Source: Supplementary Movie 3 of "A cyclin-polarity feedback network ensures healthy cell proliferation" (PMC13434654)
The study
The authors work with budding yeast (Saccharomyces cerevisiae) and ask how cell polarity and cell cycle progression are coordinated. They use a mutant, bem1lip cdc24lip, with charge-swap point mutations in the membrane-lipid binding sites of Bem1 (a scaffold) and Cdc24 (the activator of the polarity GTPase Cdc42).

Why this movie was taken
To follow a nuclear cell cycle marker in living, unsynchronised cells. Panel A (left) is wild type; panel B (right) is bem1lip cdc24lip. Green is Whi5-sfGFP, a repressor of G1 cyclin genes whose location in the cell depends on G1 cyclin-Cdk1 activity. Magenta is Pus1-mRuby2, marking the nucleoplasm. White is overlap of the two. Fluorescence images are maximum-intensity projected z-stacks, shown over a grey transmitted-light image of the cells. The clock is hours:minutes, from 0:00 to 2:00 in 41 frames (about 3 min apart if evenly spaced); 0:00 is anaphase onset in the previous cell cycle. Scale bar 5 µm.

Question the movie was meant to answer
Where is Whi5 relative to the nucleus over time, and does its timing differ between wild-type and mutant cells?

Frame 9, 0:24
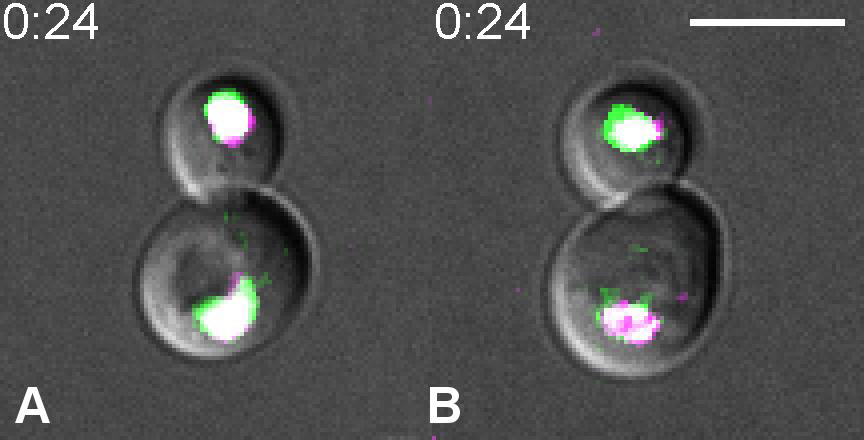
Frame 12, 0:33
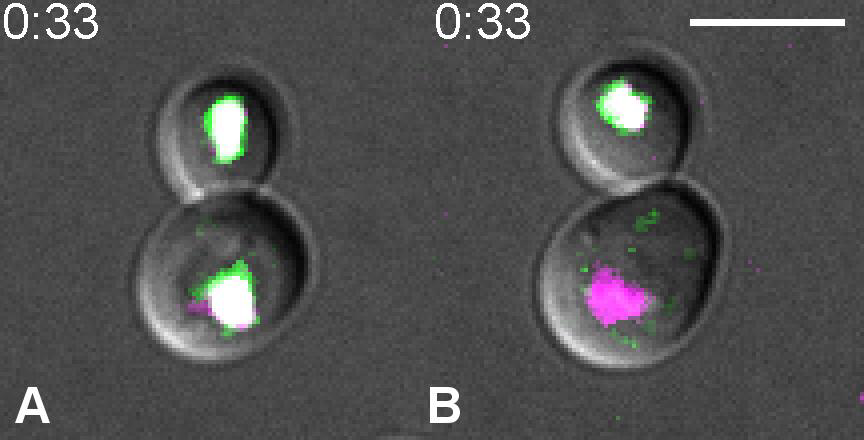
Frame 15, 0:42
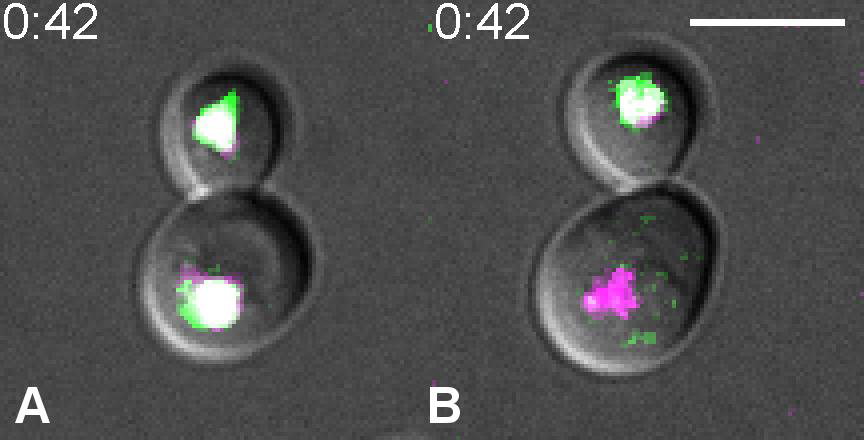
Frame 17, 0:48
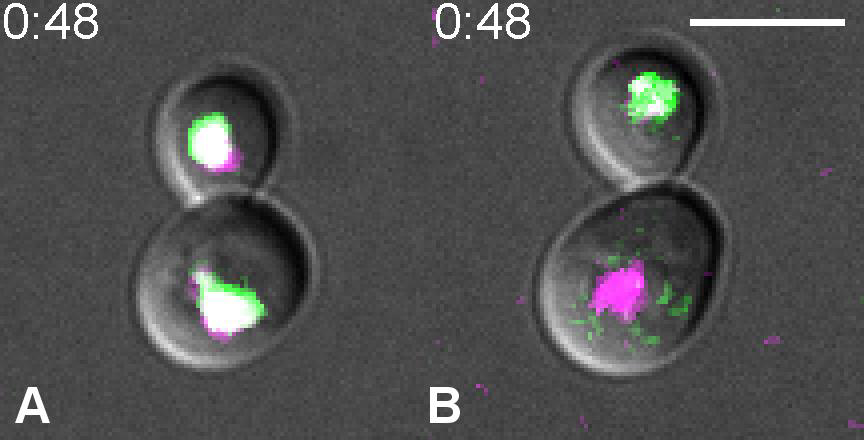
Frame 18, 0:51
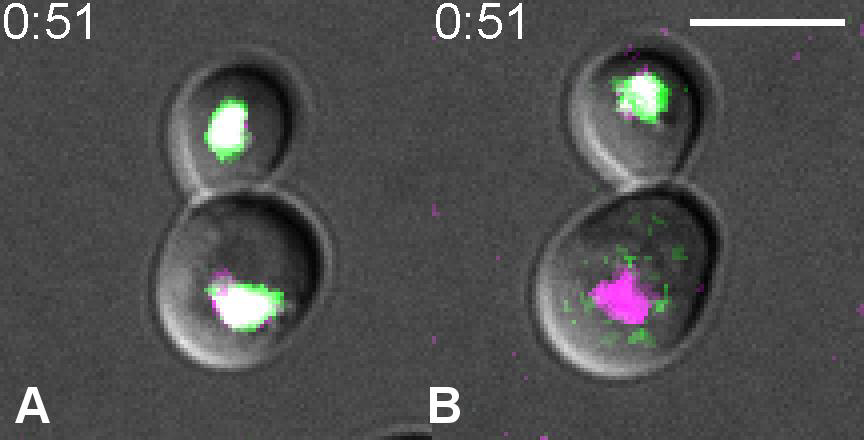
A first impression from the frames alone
Long gap between Whi5 export and budding in the mutant mother, while both mothers bud at almost the same time after Whi5 entry. Frames: the mutant mother loses most nuclear Whi5 between 0:21 and 0:27, is clear by 0:30, and never re-imports it. Her bud is unmistakable only at about 1:42-1:45. Wild type clears Whi5 by 1:06 and has a knob by 1:42. The gaps are therefore up to about 75 min against about 36 min, yet entry-to-bud is similar (about 90 and 84 min). Established: G1 cyclin-Cdk1 drives both Whi5 export and polarisation, so the two normally follow in order. Inference: the mutant seems able to sit in a stable state with Whi5 exported and no bud, so Start as read by Whi5 is not sufficient for timely budding. Slow or repeatedly failing Cdc42 patch assembly is one explanation. Another is that budding waits for a separate event timed from mitotic exit. One cell per strain, and a patch at 1:24 could shorten the gap to about 55-60 min.

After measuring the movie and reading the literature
Mutant yeast commits early but buds late
In the one mutant yeast mother shown, the nuclear commitment step came early but the bud followed more than an hour later, as the paper already reports for cell populations; the similar budding times of the two cells shown are probably chance.

What could not be tested comes first. There is one mother per strain, no polarity marker in the same cell, and no other Whi5 movie, so neither the cause of the delay nor its timer can be read from this file.

Whi5 leaves the nucleus when G1 cyclin-Cdk1 becomes active, and the same kinase normally triggers Cdc42 polarisation and budding soon after (established knowledge). The first reader saw a mutant mother export Whi5 early and bud late, while both mothers budded at nearly the same clock time.

That is seen. In the mutant mother, Whi5 enters at 0:12, is clear by 0:30 and never returns; in wild type it enters at 0:18 and is clear by 1:06. The daughters stay bright meanwhile, so bleaching is not the reason. Buds are distinct at 1:45 (mutant) and 1:42 (wild type, with a rim spot 6-12 min earlier). Export-to-bud is 72-78 min against 24-36 min.

The inference that Whi5 export is insufficient for timely budding in this mutant agrees with the paper. Exit is earlier (about 2 against 13 min after separation; 30% against 92% nuclear at 20 min after release). Budding is later (about 53 against 25 min; 78 against 27 min in mothers of the conditional strain) and less complete after release. The authors call this a loss of nuclear-cytoplasmic coordination. Failed Sec3 patches favour repeated failed polarisation as the cause; in this cell that remains inferred.

The suggestion that budding is timed from mitotic exit is not supported. Of two pairs on an anaphase clock, this one matches and Movie 5 does not (about 1:00-1:06 against 1:45-1:48). Mutants also bud late after a common G1 release. Counted from the authors' separation time, the present pair differs too, about 50 against 75 min. Against me, the mutant's largest outline change comes at 1:18, which would give another separation time.

Witte et al. (PMC5536948) put Whi5 exit about 25 min before budding and Bem1 accumulation about 12 min after exit. So the wild-type interval here is near theirs, and my subtraction-based 12 min from the source paper is only rough. A Bem1 step between Start and budding was already described.

Verdict: a correct reading of two cells whose main message is already in the source paper. Only the per-cell interval is unplotted in the figures viewed, and the coincidence in budding time is probably chance.

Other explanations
1. Budding timed from mitotic exit and not from Start. For: entry-to-bud 84 and 90-93 min in 1 of 1 pair here. Against: unequal in Movie 5 (1 pair); separation-to-bud differs strongly in mothers (Supp. Fig. 5d); mutants also bud late after a common G1 release, where mitotic exit is not the starting point (Supp. Fig. 2b). About 3%.

2. Bud hidden under the daughter from soon after 0:30. For: it emerges beside the neck, DIC is one plane. Against: no bulge in frames viewed between 11 and 34, then fast growth in 15 min. About 5%. An earlier transient polarity patch is about as likely as not and fits the main explanation; untested.

3. Whi5 loss is bleaching, focus or scaling. Against: the daughter stays bright and the mother's Pus1 stays visible. Under 2%. Pus1 does fade over the movie, so late weak Whi5 could be missed.

4. Slow growth or light damage on the pad. For: the WT mother buds about 50 min after separation against a mean near 25. May explain the slow WT; does not explain early mutant export. About 25% as a contributor; untested.

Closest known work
PMC13434654 (source, opened): nearest. Same strains, movie and conclusion; exit and budding are plotted separately, not as one interval per cell. What is left as new is only that per-cell number in one pair.

PMC5536948 (Witte et al. 2017, opened): Whi5 exits about 25 min before budding; Bem1 accumulates at light-recruited Cdc24 sites about 12 min after exit. Same order and a Bem1 step after Start; optogenetics, no lipid-binding mutant. Its 25 min also shows that 24-36 min in this WT mother is not extreme, unlike the 12 min I derived by subtraction.

PMC8177710 (opened): without Cln2, cells enter S phase while Boi1, Rga2 and Cdc24 lack their phosphorylation shift. Same principle of separable nuclear and budding programmes; different perturbation.

PMC7876276 (search result only): mitotic delay after polarity failure; downstream.

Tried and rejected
Outline area to date budding: mask too loose, no kink. Fixed-window texture at the bud site: contaminated in A; in B it rises only from frame 37. Outline-change score for separation: ambiguous in B. Entry-to-bud equality as a timer: not repeated in Movie 5. Movie 6: no anaphase zero and no Whi5, so no interval.

